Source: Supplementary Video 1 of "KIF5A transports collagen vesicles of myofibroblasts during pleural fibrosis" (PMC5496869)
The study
The authors use cultured primary human pleural mesothelial cells, which take on mesenchymal properties when treated with TGF-β, and ask whether a microtubule motor of the kinesin family has a role in the handling and secretion of collagen-1 (Col-1).

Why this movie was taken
It is part of the live imaging of two tagged proteins in the same cell. Cells were given viral vectors for mCherry-Col-1 and GFP-KIF5A (a kinesin-1 heavy chain) and filmed 48 hours later on a DeltaVision OMX structured illumination microscope at 37 °C. Colours are pseudocolours: Col-1 is shown green and KIF5A red, so overlap looks yellow. Single merged panel. The cell is probably TGF-β treated, but the caption does not say so. The clock (min:sec) runs from 00:00 to 00:30 over 151 frames, about 0.2 s apart. Scale bar 10 µm.

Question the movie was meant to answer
How are the Col-1 and KIF5A signals distributed in a living cell, how does each behave over time, and what relation, if any, is there between them?

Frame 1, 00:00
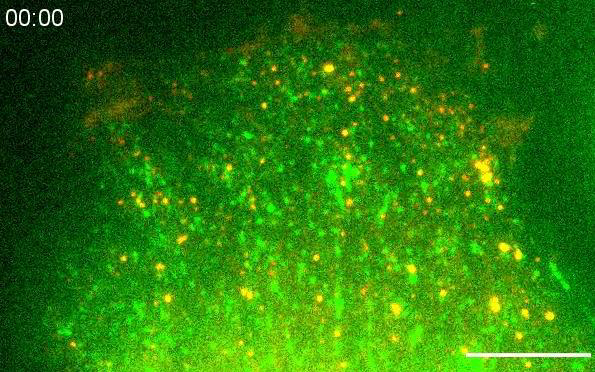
A pleural mesothelial cell makes procollagen-1 in the ER, passes it through the Golgi and ships it to the surface in membrane carriers. In many cells, kinesin-1 walks toward microtubule plus ends, usually at the periphery, so KIF5A is a plausible motor for the outward leg. The film asks whether the tagged motor and collagen sit on the same structures and move together.

At the start, this cell holds Col-1 in hundreds of small puncta plus some larger clumps and short elongated elements, over a haze that strengthens toward one side of the field, probably the thicker, ER-rich cell interior. KIF5A also forms hundreds of spots, but on only partly the same structures: about 85% of its brightest spots coincide with a Col-1 peak, against roughly 13% expected by chance, while about a third of bright Col-1 structures carry no detectable KIF5A. Some spots abut a Col-1 body or lie at the end of an elongated one, and several cluster near one lateral margin. Toward the cell edge, some spots are KIF5A-rich with little Col-1, and diffuse KIF5A fills the peripheral corners, perhaps motor gathered at microtubule ends.

Overlap at this resolution shows proximity, not attachment; the brightest shared spots could be carriers, lysosomes or aggregates of overexpressed protein. A faint Col-1 signal follows KIF5A even in the diffuse corners, so spectral spill may inflate some of the overlap. Movement cannot be judged from one frame.

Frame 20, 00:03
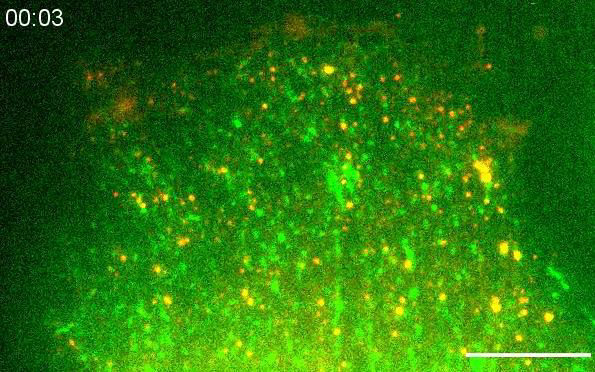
Col-1 and KIF5A structures both make motor-like runs in the first 3 s, though not together. Most KIF5A-bearing spots, including the marginal cluster and the large shared bodies, stay within about a micron, so they are probably tethered, paused or too bulky to travel. The exception lies between the central clump and the front: one KIF5A spot with little Col-1 runs about 2.2 µm outward in 2 s, near 1.1 µm/s, a speed that suits kinesin-1. About a micron to one side, a bright Col-1 body without visible KIF5A also heads outward, stretching and rounding up as it covers about 3 µm at about 0.9 µm/s. They may use parallel microtubules, but they are separate objects.

An elongated Col-1 element in the mid-cell goes the other way. It bends and re-extends as it covers roughly 4 µm, at about 1 µm/s, toward the thicker interior, and ends up against a nearly stationary KIF5A-positive spot. The Col-1 body previously touching that spot has separated from it. The speed and stretching suggest a motor pulling a membrane tubule along a microtubule, but it carries little visible KIF5A and moves inward, so dynein or another motor is possible. Whether the new contact is docking or chance is unclear.

In one peripheral corner, diffuse KIF5A gathers into a rounder patch, perhaps as the thin edge reshapes.

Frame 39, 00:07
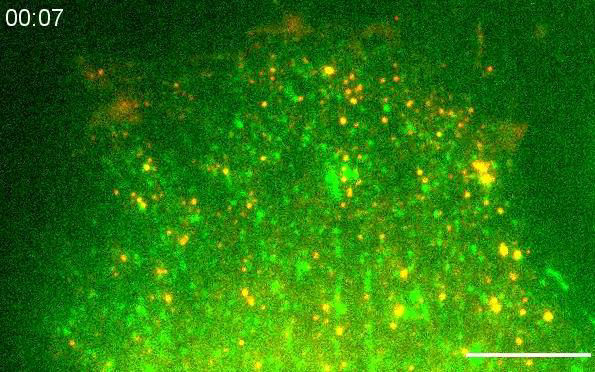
The Col-1 element that had reached a KIF5A-positive spot does not stay there, which weakens the idea of stable docking. Within about 2 s it slides past the spot and stretches into a tubule still touching it, while its leading end reaches the place, about 2.5 µm further inward, where the separated Col-1 body lay. The tubule then shortens, letting go of the spot and gathering into a compact mass. By 00:07, Col-1 there forms a broad patch against a large, nearly stationary KIF5A-positive body; fusion and simple crowding cannot be told apart.

Fast extension followed by recoil suggests a membrane carrier pulled along a microtubule while briefly held at its rear. The KIF5A spot stays put during the passage and shifts inward by less than 1 µm only afterwards, so the two are not travelling as one unit. Dynein may supply the inward pull, and the spot may be a transient tether or merely lie on the same track.

KIF5A makes another short outward run of its own. Just interior to the central clump, a KIF5A spot with faint Col-1 moves about 1.6 µm outward in little more than a second, around 00:03-00:04, and joins two waiting spots. The marginal cluster and central Col-1 clump hold position, and diffuse KIF5A persists at the cell corners.

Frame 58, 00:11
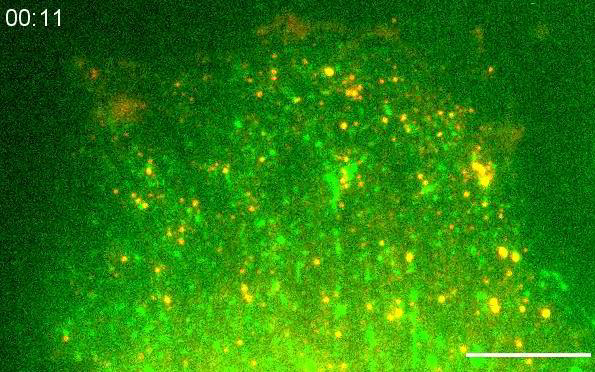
The Col-1 mass does not stay with the KIF5A body it met, so the contact at 00:07 was probably crowding or brief docking, not fusion. Within a second the broad patch draws out into a strip alongside the body, and by 00:11 it is a fainter, broken streak that has mostly pulled clear. A tubule strung out along a microtubule would look like this, though some dimming may be loss of focus. The KIF5A body stays, now resolving into several close spots.

The KIF5A-positive spot the tubule slid past reverses its small inward shift and creeps about 1.3 µm outward over 4 s. That direction would suit kinesin-1, but at about 0.3 µm/s it could equally be a tug-of-war with dynein or drag from the cytoplasm. No large Col-1 element travels with it.

Near the cell's front, several scattered KIF5A spots gather into a tight group, while the central Col-1 clump only lengthens a tail. A rod-like Col-1 element by the lateral margin buckles, so it is flexible, probably membrane-bound.

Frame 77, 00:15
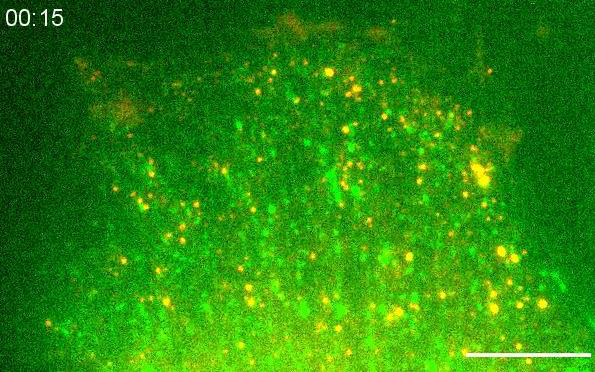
One KIF5A structure now travels outward with collagen aboard, the clearest sign so far of shared transport. A spot near the lateral margin, standing apart from other bodies, moves steadily about 1.8 µm toward the edge in 4 s, near 0.45 µm/s. Its Col-1 signal stays superimposed on the motor as it moves and is about twice that of spots showing KIF5A almost alone, so spectral spill probably does not explain it. A carrier loaded with both is the simplest reading, though a lysosome or aggregate could look similar. In the mid-cell, another KIF5A spot with weaker Col-1 covers about 2 µm outward, mostly in a 2 s burst near 0.9 µm/s, and then pauses.

Larger Col-1 bodies move without visible KIF5A. From about 00:13 a compact one emerges from the deep interior and heads outward about 3.5 µm in 2 s, near 1.8 µm/s, within the range kinesins can reach. In the central clump, one lobe slides roughly 1.5 µm inward past KIF5A spots that only loosen and spread, while its neighbour draws into a rod. A rounded Col-1 patch also appears near a stationary KIF5A body after 00:13 without a traceable approach; it may have risen into focus.

Thus KIF5A probably marks a small moving subset, while most bright bodies, including the marginal cluster, remain parked.

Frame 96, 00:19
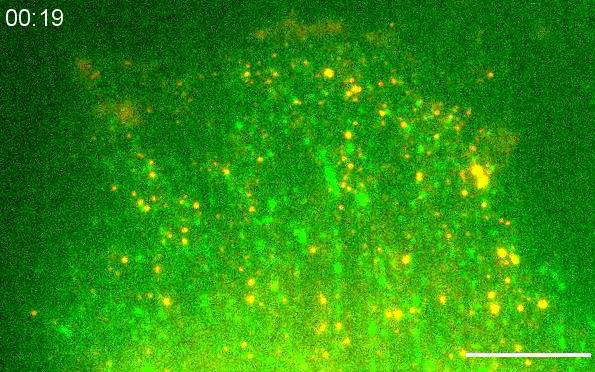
Collagen now makes its fastest outward run, and the cargo that moves best shows no obvious KIF5A. The compact Col-1 body that came outward at 00:13-00:15 first slips back about 2 µm, then reverses at about 00:17 and shoots outward, covering about 6 µm by 00:19 near 3 µm/s. A second body sets off on a roughly parallel path and covers about 3 µm. Slipping back and then moving straight and fast is what a carrier pulled by opposing motors would do. In HeLa cells, kinesin-driven secretory vesicles average about 1.2-1.7 µm/s, and runs above 3 µm/s are rare while KIF5B and KIF13B are present (PMC7710357). The 3 µm/s run is therefore faster than expected for KIF5A alone; another kinesin, or dynein on an oppositely oriented microtubule, may do the pulling.

KIF5A also runs, at a speed closer to kinesin-1's. Along one lateral margin, a KIF5A spot leaves a bright body around 00:16-00:17, covers about 2.6 µm outward in under 2 s, near 1.6 µm/s, and reaches another KIF5A spot; any Col-1 on it is weak. On the opposite margin, the spot carrying both signals advances another 1.4 µm. The mid-cell spot that had run outward turns round and goes about 2.5 µm back inward, so visible KIF5A does not by itself predict outward travel. KIF5A spots beside the central Col-1 clump only regroup. The rounded Col-1 patch that appeared earlier disperses or leaves focus while its KIF5A neighbour stays.

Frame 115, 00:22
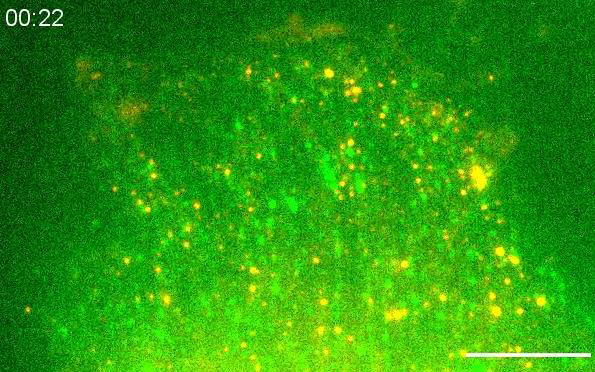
Collagen keeps moving outward on one path and reverses on another, still without obvious KIF5A. The compact Col-1 body that made the fastest run advances another 2.5 µm or so. It starts near 1 µm/s and slows to roughly half that or less, as a carrier might when it loses active motors or meets dynein or an obstacle. The nearest KIF5A spot, a little over 1 µm away at 00:19, creeps inward instead, so the two end almost 5 µm apart and are clearly not travelling together. The second runner advances slightly until about 00:20, then goes back inward about 2.5 µm in roughly a second and is lost in the haze. So abrupt a reversal suggests that a motor of opposite direction, perhaps dynein, took over, or that a stretched tether recoiled.

Some coupling remains possible: beside the central clump, a Col-1 lobe shifts about 1.3 µm outward among KIF5A spots, then stalls.

KIF5A structures also rearrange. A spot near the margin splits into two about 1 µm apart, three interior spots crowd into one cluster, and two neighbouring mid-cell spots move about 1 µm outward in tandem, perhaps on one track. The bright marginal cluster stays parked.

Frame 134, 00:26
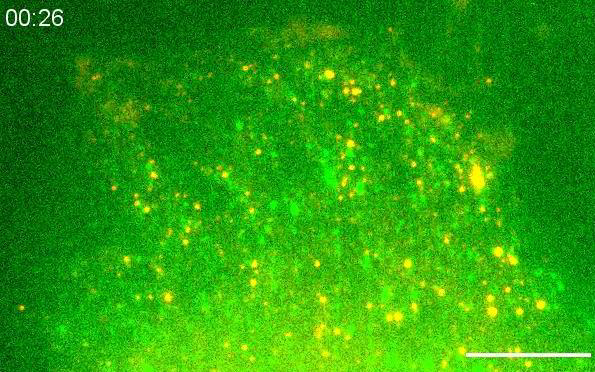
Clustered KIF5A structures separate again, so the interior crowding at 00:22 was probably brief contact, not fusion. One spot leaves the group by 00:23, pauses, then steps outward by 00:25, about 1 µm in all, while the other two stay. It ends roughly 1 µm from a Col-1 body that already lay there at 00:22 and has hardly moved, so the spot approached the collagen rather than arriving with it.

Other KIF5A motion is mostly short and halting. A nearby small spot slides about 1.5 µm outward, the longest of these moves, with little Col-1. Its larger neighbour advances nearly 1 µm by 00:24, then slips back almost half of that, as opposing motors or elastic tethering could cause. The two mid-cell spots continue outward in tandem, about 0.5 µm or less, supporting a common track or link.

More Col-1 bodies emerge in the interior without visible KIF5A; with no traceable approach, arrival and a rise into focus cannot be distinguished. The collagen runner that had advanced by 00:22 goes no further and settles back slightly. The central clump and marginal cluster stay parked, and no comparable long run of a large collagen body is seen, so fast transport appears episodic.

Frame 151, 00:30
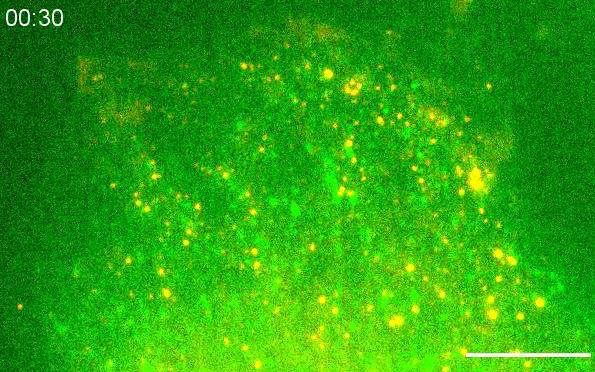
KIF5A-bearing structures now show their most consistent outward drift, though it is slow. The tandem mid-cell pair advances about 1 and 1.4 µm, the rear spot closing the gap, so a shared track with separately driven spots fits better than the rigid link that was possible earlier. Two other interior spots also move outward, about 1.3 and 1.6 µm. At roughly 0.3-0.4 µm/s, all are slower than the fast runs of either protein, which suits kinesin-1 working against dynein, drag or tethers; slow bulk flow is less likely, because neighbouring spots stay still or slip inward.

Beside the central Col-1 clump, scattered KIF5A spots gather at its inner end as a small Col-1 lobe shifts about 1 µm toward them. This is close association without shared travel outward. Near the front, KIF5A spots tighten into a rosette, while the marginal cluster stays parked.

The lateral spot carrying both signals, now near the cell's edge, has almost stopped, with Col-1 and KIF5A still superimposed after a joint journey of about 5 µm. Over 30 s, then, the movie shows the two proteins travelling outward together on at least one structure, while the fastest collagen carriers lacked visible KIF5A. It supports a KIF5A role on a subset of carriers without proving that the motor moves or secretes the collagen.

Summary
A pleural mesothelial cell makes procollagen-1 in the ER, passes it through the Golgi and sends it outward in membrane carriers that microtubule motors can pull. Here Col-1 occupies many puncta, tubules and clumps, while KIF5A marks a partly overlapping set of spots plus diffuse pools at cell corners (00:00). In the first 3 s a KIF5A spot and a separate Col-1 body each ran 2-3 µm outward near 1 µm/s. From 00:00 to 00:11 another Col-1 element ran inward, stretched past a KIF5A-positive spot, massed beside a KIF5A-positive body and drew away, so neither contact lasted. A compact Col-1 body came outward at 00:13-00:15, slipped back, then ran about 6 µm near 3 µm/s (00:17-00:19) without visible KIF5A, and slowed by 00:22; a second advanced and reversed. Most KIF5A spots paused or crept both ways, with a few short runs near 1-1.6 µm/s. A lateral spot carrying both proteins travelled about 5 µm toward the edge between 00:07 and 00:30, and a mid-cell pair advanced about 3 µm after 00:15. The central Col-1 clump reshaped in place and the marginal KIF5A cluster barely moved. Transport was episodic, probably reflecting motor recruitment, opposing motors and tethers.

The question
Partly. Most bright KIF5A spots coincide with a Col-1 peak (about 85%, against 13% by chance), but about a third of bright Col-1 structures lack detectable KIF5A (00:00). Col-1 makes the fastest runs, in both directions (00:17-00:20), while KIF5A spots mostly move slowly, with net outward travel in a subset. One lateral spot shows both signals superimposed over about 5 µm of outward travel (00:07-00:30), which is good evidence for a shared moving structure. The large, traceable Col-1 bodies did not travel with a KIF5A spot, and some KIF5A runs carried little Col-1. Two cautions apply: a faint Col-1 signal follows KIF5A even in diffuse corners, so spectral spill may add overlap, although the lateral spot has about twice the Col-1 expected from that; and Col-1 background rises everywhere, also outside the cell. The movie supports KIF5A riding with collagen on some carriers; it does not show that KIF5A moves or secretes it.

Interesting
1. The lateral spot carrying KIF5A and Col-1 slows near the periphery, covering about 2.5 µm from 00:07 to 00:15 but only 0.7 µm from 00:22 to 00:30. It may be reaching a microtubule end or cortical tether. The slowing is clear, the cause uncertain. Label microtubules and plus-end proteins, then depolymerise with nocodazole.

2. Separate KIF5A spots near the front gather into a ring-like rosette by 00:30. They could surround one endosome or carrier, or collect where microtubules converge. I am fairly sure of the gathering, unsure of the structure. Test with endosome, lysosome and membrane markers in 3D.

3. The diffuse KIF5A corner beside the marginal cluster draws in, its outer tip retreating about 2 µm and its centre nearly 1 µm, and nearby bodies shift inward about 0.6-0.7 µm. A speck outside the cell does not follow, so this is probably local edge retraction, perhaps with motor held at microtubule ends; focus drift is still possible. I am moderately confident. Image a membrane marker and actin, inhibit myosin, and compare motor-dead KIF5A.

